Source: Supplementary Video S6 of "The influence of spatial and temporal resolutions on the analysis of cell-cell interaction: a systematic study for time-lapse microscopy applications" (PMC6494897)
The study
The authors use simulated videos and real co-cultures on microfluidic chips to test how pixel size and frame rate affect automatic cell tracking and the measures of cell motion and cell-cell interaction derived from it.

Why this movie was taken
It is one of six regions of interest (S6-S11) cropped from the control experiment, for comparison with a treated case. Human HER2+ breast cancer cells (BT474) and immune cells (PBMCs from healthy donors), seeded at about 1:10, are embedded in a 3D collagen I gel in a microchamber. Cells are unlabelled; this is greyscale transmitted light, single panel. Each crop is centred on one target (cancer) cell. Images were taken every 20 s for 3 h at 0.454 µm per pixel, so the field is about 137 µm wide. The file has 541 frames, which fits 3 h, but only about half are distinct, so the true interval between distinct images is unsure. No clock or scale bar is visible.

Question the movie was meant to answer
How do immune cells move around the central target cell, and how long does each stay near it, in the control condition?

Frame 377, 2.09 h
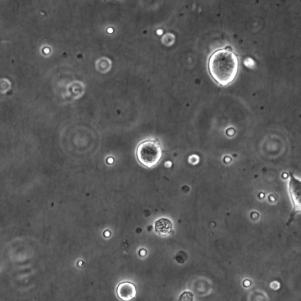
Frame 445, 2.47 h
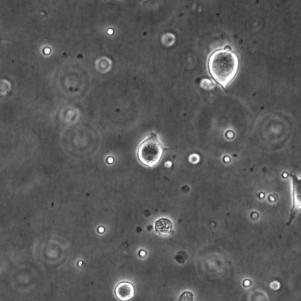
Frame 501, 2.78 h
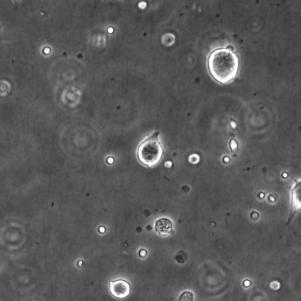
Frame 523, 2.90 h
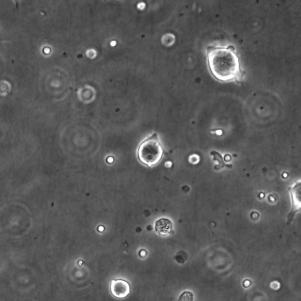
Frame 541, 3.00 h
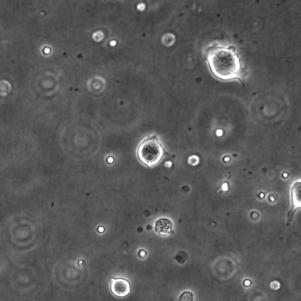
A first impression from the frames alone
Resting immune cell polarises toward an approaching crawler before their bodies meet. Seen: the resting cell, round since about 2.05 h, forms a short process facing the crawler at 2.63-2.64 h while a gap of about 3 µm remains. By 2.66 h it is teardrop-shaped toward the crawler, the pair overlaps with several arms by 2.74 h, and two moving bodies separate by 2.78 h. Inference: a short-range chemokine, a thin unseen tether or tugging on shared collagen could act before the visible bodies touch. One event could also be coincidence.

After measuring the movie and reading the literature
Resting immune cell reaches toward an approaching cell
Once in the film, a resting immune cell pushed out a short arm toward another immune cell while a visible gap of several micrometres remained, but what seems to be the same cell had ended three earlier rests without reaching for a crawler in this way, so this single event cannot show that it sensed its neighbour.

The decisive test is missing: no matched set of restarts, with and without an approaching neighbour, could be extracted reliably. What follows rests on one event in one cell pair.

The observation holds. In S6 a small round immune cell, mostly still since about frame 370, changes shape at 473-474 and at 475 carries a dark process about 4 µm long. The process is about 28-30 baseline SDs deep and points to 135°, while the crawler lies at 129-132°. About 6 µm separated the outlines at onset, and about 3-4 µm remained between process tip and crawler at 475-476, with no bridge in the line profiles. The crawler paused, extended its own front, and the two met at 479. They tangled until about 498 and parted by 500-502. A neighbouring round cell did not change, which argues against a focus shift.

The interpretation is not established. Followed backwards, apparently the same cell woke four times, and only one of the four wake-ups began with a process aimed at an in-focus crawler. At 187 no in-focus immune cell was near. At 310 the first process pointed lower-left, with only a cancer-cell process and an out-of-focus cell close. At 66-70 another motile cell was about 14 µm away, yet the cell moved left; an arm at frame 70 pointed up-right and may be a trailing one. The three complete rests lasted about 99, 104 and 104 frames, so the last restart fell when earlier ones would predict, but three rests in one cell do not prove a rhythm.

Small processes before the approach cut both ways. At 464-465 one faced the crawler from 17-18 µm, which fits either an early restart or a response. Weak signals at 436 and 453 missed the mover by about 40-60°.

The stricter screen found three genuine wake-ups, one facing a crawler, but missed two of this cell's own. Of 172 approach candidates I inspected 72, none from S10 or S11; besides the target event I saw no pre-contact process, yet most approached cells never moved. S7 repeats the same field.

One focal plane at 0.454 µm per pixel cannot exclude a thin contact, so 'before contact' means before visible contact.

The paper plots only tracks here (Fig. 6a) and models immune-immune interaction as short-scale repulsion. The nearest opened result is spontaneous T-cell pausing (PMC5747518); homotypic encounters (PMC3995717) and chemokine recruitment (PMC7669268) are also known. What is left is the aim of one restart. Verdict: a real, well-resolved single event, most likely a spontaneous restart that happened to face a neighbour.

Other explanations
1. Directed response before body contact (short-range chemokine, or collagen tugged by the crawler), about 20%. For: alignment, onset during approach, four frames sustained, then mutual extension; 464-465 already at 120°. Against: 1 event; 3 other wake-ups of the same cell not aimed at a crawler; weak signals at 436 and 453 off by about 40-60°. Mechanism untested.
2. Unseen thin contact (microvillus, retraction fibre, out-of-plane lamella), about 17%. For: this resolution in one focal plane cannot exclude it; the crawler's front is irregular at 470-472. Against: no bridge in line profiles at 473-476.
3. Focus shift, debris or the blob belonging to the crawler, about 3%. Against: the blob is continuous with the resting cell's outline, that body shifts about 2 px toward it, the neighbouring round cell is unchanged, and the process shortens back into the cell at 479-481.

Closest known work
Nearest opened: PMC5747518 (passages): human T cells pause spontaneously, without extrinsic contact or antigen, with intermittent Orai1 calcium signals. Same: stop-and-go without contact. Differs: confined channels and lymph node; the passages read do not treat the direction of the first process at restart or 30-min rests. What is left as new: one restart whose first large process faced a crawler across a visible gap, followed by mutual extension.
PMC3995717 (passages): CLL lymphocytes in dense culture show amoeboid motility and frequent transient homotypic contacts. Differs: leukaemic B cells; no pre-contact polarisation in the passages read.
PMC7669268 (passages): cytotoxic T cells in collagen recruit others by CCL3/CCL4. Differs: needs target engagement, long range, population level.
PMC2276041 (abstract only): T-cell migration in 3D matrix begins with a default polarisation program.
PMC12265740 (abstract only): T-cell protrusions and CAR signalling at first contact with HER2+ breast cancer cells; heterotypic and at contact.

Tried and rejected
A check failed on an import; a check on a truncated file. A strict ring filter rejected the target cell itself and was replaced. A -20 threshold gave 279 detections, dominated by jitter and neighbours; not used. A stricter threshold (-32, two frames, local SD) gave 22 detections in 36,378 cell-frames and recovered the known event at 475; by eye only main 314, main 475 and S8 112 are genuine wake-ups, so 1 of 3 faced an in-focus crawler. It missed the same cell's wake-ups at 66-70 and 187, so it undercounts. An automatic approach list gave 172 candidates, some duplicated in S9/S11; in the first 72 I saw no pre-contact process facing a mover except the target event itself (entry 18), but many are out-of-focus movers, debris or never-motile cells, and 100 were not inspected. Treated movies S12-S18 were not opened because all five openings went to controls.

